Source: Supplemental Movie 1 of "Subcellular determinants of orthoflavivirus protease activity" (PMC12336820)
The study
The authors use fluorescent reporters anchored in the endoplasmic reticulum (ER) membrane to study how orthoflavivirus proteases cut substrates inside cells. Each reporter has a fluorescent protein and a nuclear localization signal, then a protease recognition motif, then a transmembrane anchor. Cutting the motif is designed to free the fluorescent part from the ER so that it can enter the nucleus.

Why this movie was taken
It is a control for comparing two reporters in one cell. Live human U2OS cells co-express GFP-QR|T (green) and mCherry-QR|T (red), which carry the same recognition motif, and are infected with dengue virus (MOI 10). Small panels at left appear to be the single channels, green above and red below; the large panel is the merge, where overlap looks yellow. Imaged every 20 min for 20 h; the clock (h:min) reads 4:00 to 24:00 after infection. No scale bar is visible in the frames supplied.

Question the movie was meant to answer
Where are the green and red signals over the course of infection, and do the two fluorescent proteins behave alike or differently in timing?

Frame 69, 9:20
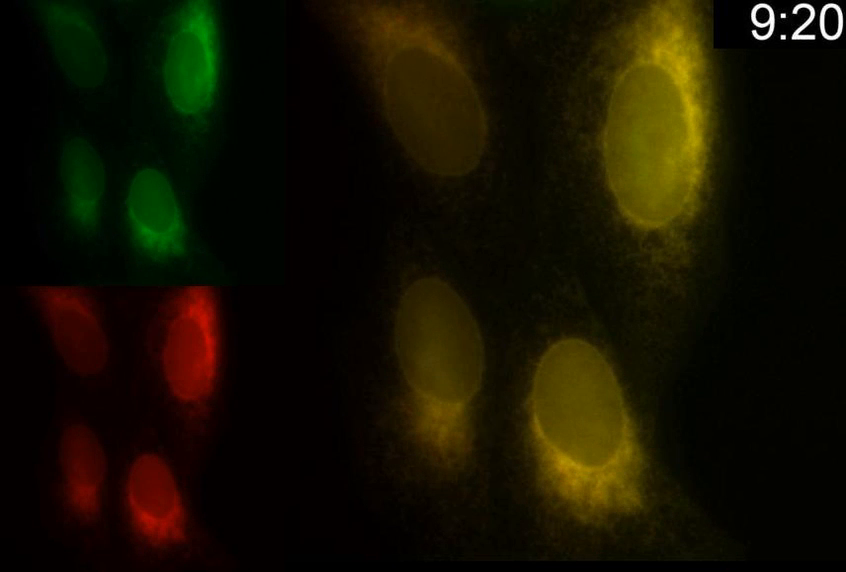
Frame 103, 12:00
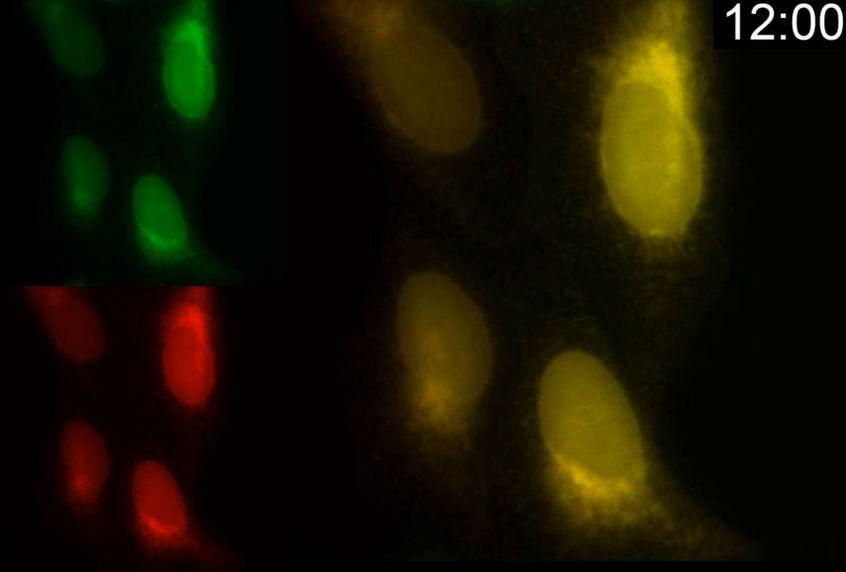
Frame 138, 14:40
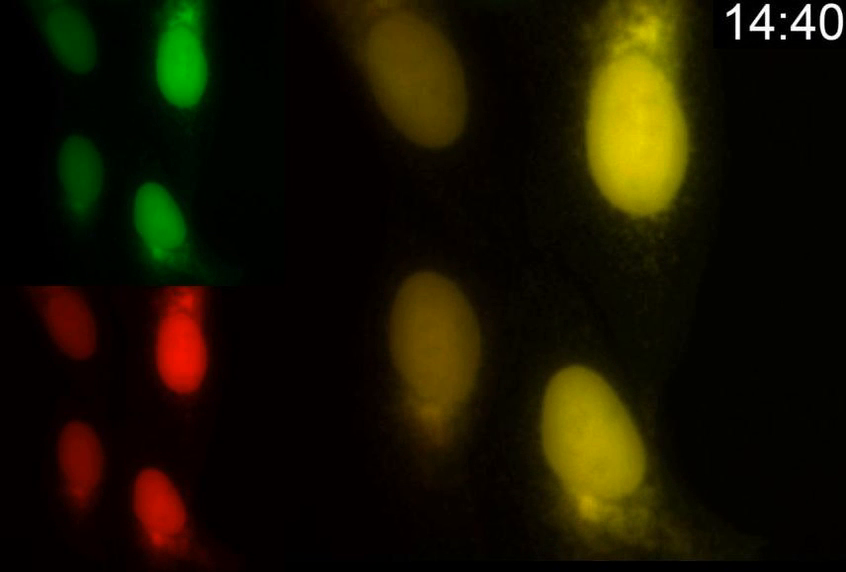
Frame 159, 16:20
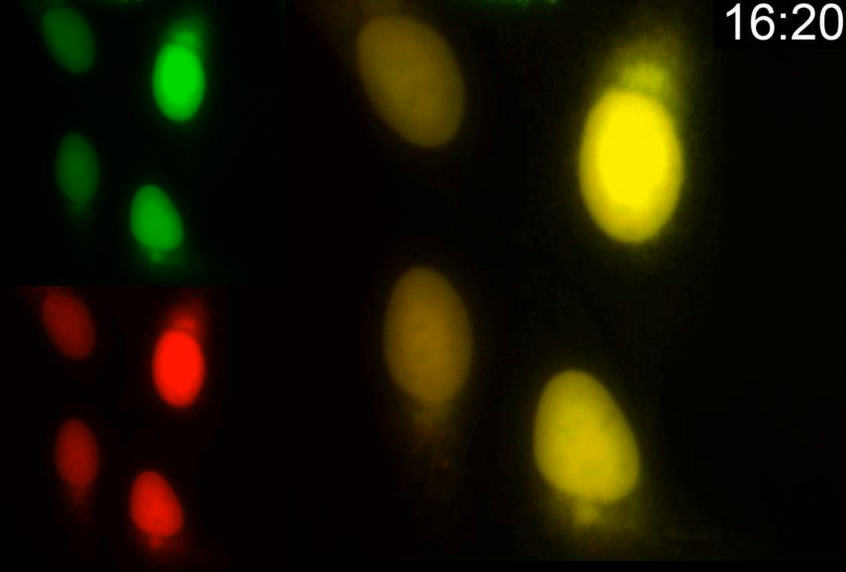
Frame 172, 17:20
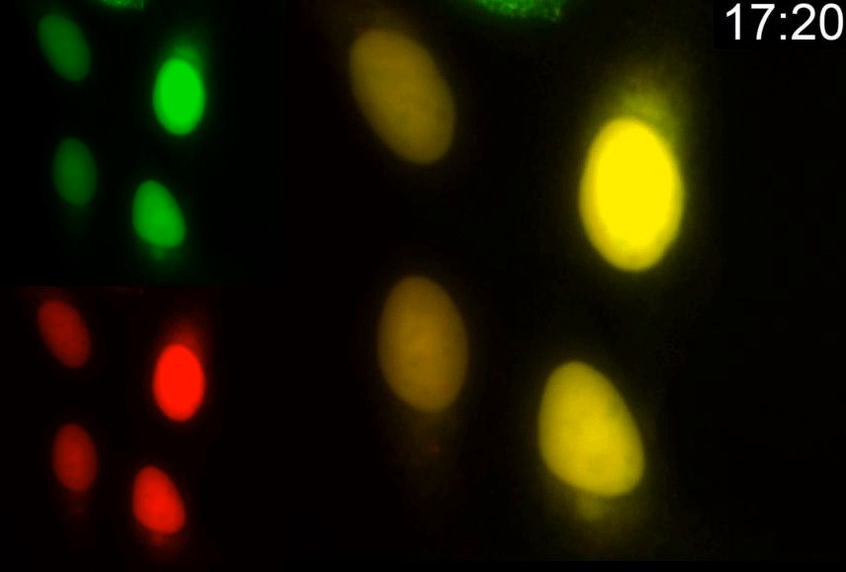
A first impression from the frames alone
Labelled ER gathers at one nuclear pole, brightens just before bulk release, and is the last ER to clear. Seen: in the strongest expresser the ER leaves the nuclear flank, packs at one pole and brightens from about 10:00 to 11:40. The nuclear rim and the sparse ER around the rest of the nucleus lose contrast next, while the polar cap shrinks slowly and remains as haze after 17:20. The lower bright cell behaves similarly, its cap shrinking to a small patch. Known: dengue rearranges perinuclear ER, and its protease is ER-anchored. Inference: the late-clearing cap could be convoluted or virus-expanded membrane that collects substrate, an ER subdomain poor in active protease, the site of new reporter synthesis, or simply the thickest ER store. If protease were concentrated there, one might expect it to empty first, so its late clearance is informative.

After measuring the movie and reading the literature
Dengue-infected cells pile labelled ER beside the nucleus
In six dengue-infected cells the labelled ER becomes brightest at one side of the nucleus before the reporter is cut there, and that pile fades last most probably because most of the substrate sits in it, with no sign that it is short of viral protease.

The question was whether dengue-infected cells pile labelled ER at one side of the nucleus before the reporter is cut, and whether the late emptying of this pile says something about the protease. No mock movie, same-movie ER marker or z-stack exists here, so the cause of the gathering is untested in these movies.

The gathering is seen in 4 of 4 cells of the movie. From 4-5 h to 10-11 h the cap brightens by a factor of 1.14 to 1.90 while flanks and the opposite pole lose 17-39%, with total ER signal roughly level. Caps peak between 8:40 and 11:20; the main nuclear rise begins at about 11-12 h. It starts earlier than the first reader said and is not special to bright cells. In the second movie both cells' caps brighten, but the signal becomes clearly more concentrated in only 1 of 2.

The cap is the last labelled ER to be seen in 4 of 4 cells, half gone by 16:40-18:20. Whether it also loses its signal more slowly, as a fraction, is less sure: raw values put the cap first in only 2 of 4 cells; subtracting even half of the estimated nuclear halo makes it 4 of 4.

Movie 2 gives a weak form of the test the first reader wanted, since it holds a fast and a slow substrate in the same ER. A protease-poor cap should keep relatively more fast substrate. By 13 h the bright-ER ratio has fallen as much as that in dim ER in the upper cell (0.63 to 0.42 against 0.58 to 0.43) and more in the lower (0.52 to 0.19 against 0.60 to 0.30). So a protease-poor cap is disfavoured, 0 of 2. A protease-rich cap is hinted at in 1 of 2 cells, with background as a confounder. Reporters probably mix along the continuous ER (inferred), which would hide local differences.

The ordinary account fits best: infection gathers ER beside the nucleus, and the largest store of substrate stays visible longest. The paper's Fig. 1C supports it: in one infected cell the uncleaved ER half lies in dense perinuclear clumps with dsRNA; yet the mock cell there also has a polar ER cap, so normal polarity is the main rival.

Fig. 6A shows the caps of this field but the paper plots only nuclear signal. The same laboratory had reported perinuclear ER increase in infected, not mock, cells, and another group described perinuclear ER concentration, also with dengue. Left as new is only the order of emptying. A mock movie with an uncleavable ER marker, in z, would settle it.

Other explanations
1. Cap is ER poor in active protease, about 6%. For: last to clear. Against: no excess of fast substrate in 0 of 2 Movie 2 cells beyond the starting difference. A QR|T-specific block is not excluded.
2. Cap is where protease acts fastest, about 10%. For: lower Movie 2 cell, ratio 0.19 against 0.30 at 13 h, 0.15 [0.13-0.16] against 0.28 [0.23-0.35]; dsRNA lies with the clumps. Against: 1 of 2 cells; upper cell 0.42 against 0.43; dim-ER ratios stop falling near 0.3, as an autofluorescence or halo floor would give, and this floor was not independently measured.
3. Normal polar ER plus cell movement or shape change, without a viral cause, about 30% as main cause of gathering. For: caps at 4 h; mock caps in Figs 1C and 4A; cells move. Against: published live mock comparison.
4. Continued reporter synthesis at the cap, about 20% as a contributor to late haze: untested.
5. Imaging artefact, about 5% for the gathering: sharpness is steady from 5 h. Halo is a real part of late haze.

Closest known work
Nearest: PMC9640912 (opened; its figures not seen): same laboratory, U2OS, dengue, same 20-min 20-h imaging, ER-lumen marker and mock cells; perinuclear ER signal rises only in infected cells and correlates with nuclear reporter. What is left as new: only the region-by-region order of emptying and the fast/slow ratio comparison.
PMC10754076 (opened): Zika, and stated also for dengue, concentrates ER in perinuclear main compartments (50.9% of ER against 26.7%) with NS proteins and dsRNA; HeLa, from 16 h, no protease substrate.
PMC3366941 (opened): dengue rearranges and expands ER by 12 h, needs viral protein synthesis; no cleavage substrate followed.
Searches gave no report of regional emptying of an ER protease reporter.

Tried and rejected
First nuclear fit gave no output; the second locked on to ER edges in UR and LR early; replaced by hand-placed centres with limited refinement. Mean green/red ratio in Movie 2 set aside because nuclear halo and background lift dim ER; replaced by high-pass slopes with bootstrap and same-motif control, then distance-matched slopes. Dim-ER ratios after about 14 h not used: little red remains and they drift up (to 0.66 and 0.60 at 18:40). Fractional late retention without halo subtraction does not single out the cap in UR and LR, so the stronger claim of preferential retention was narrowed.

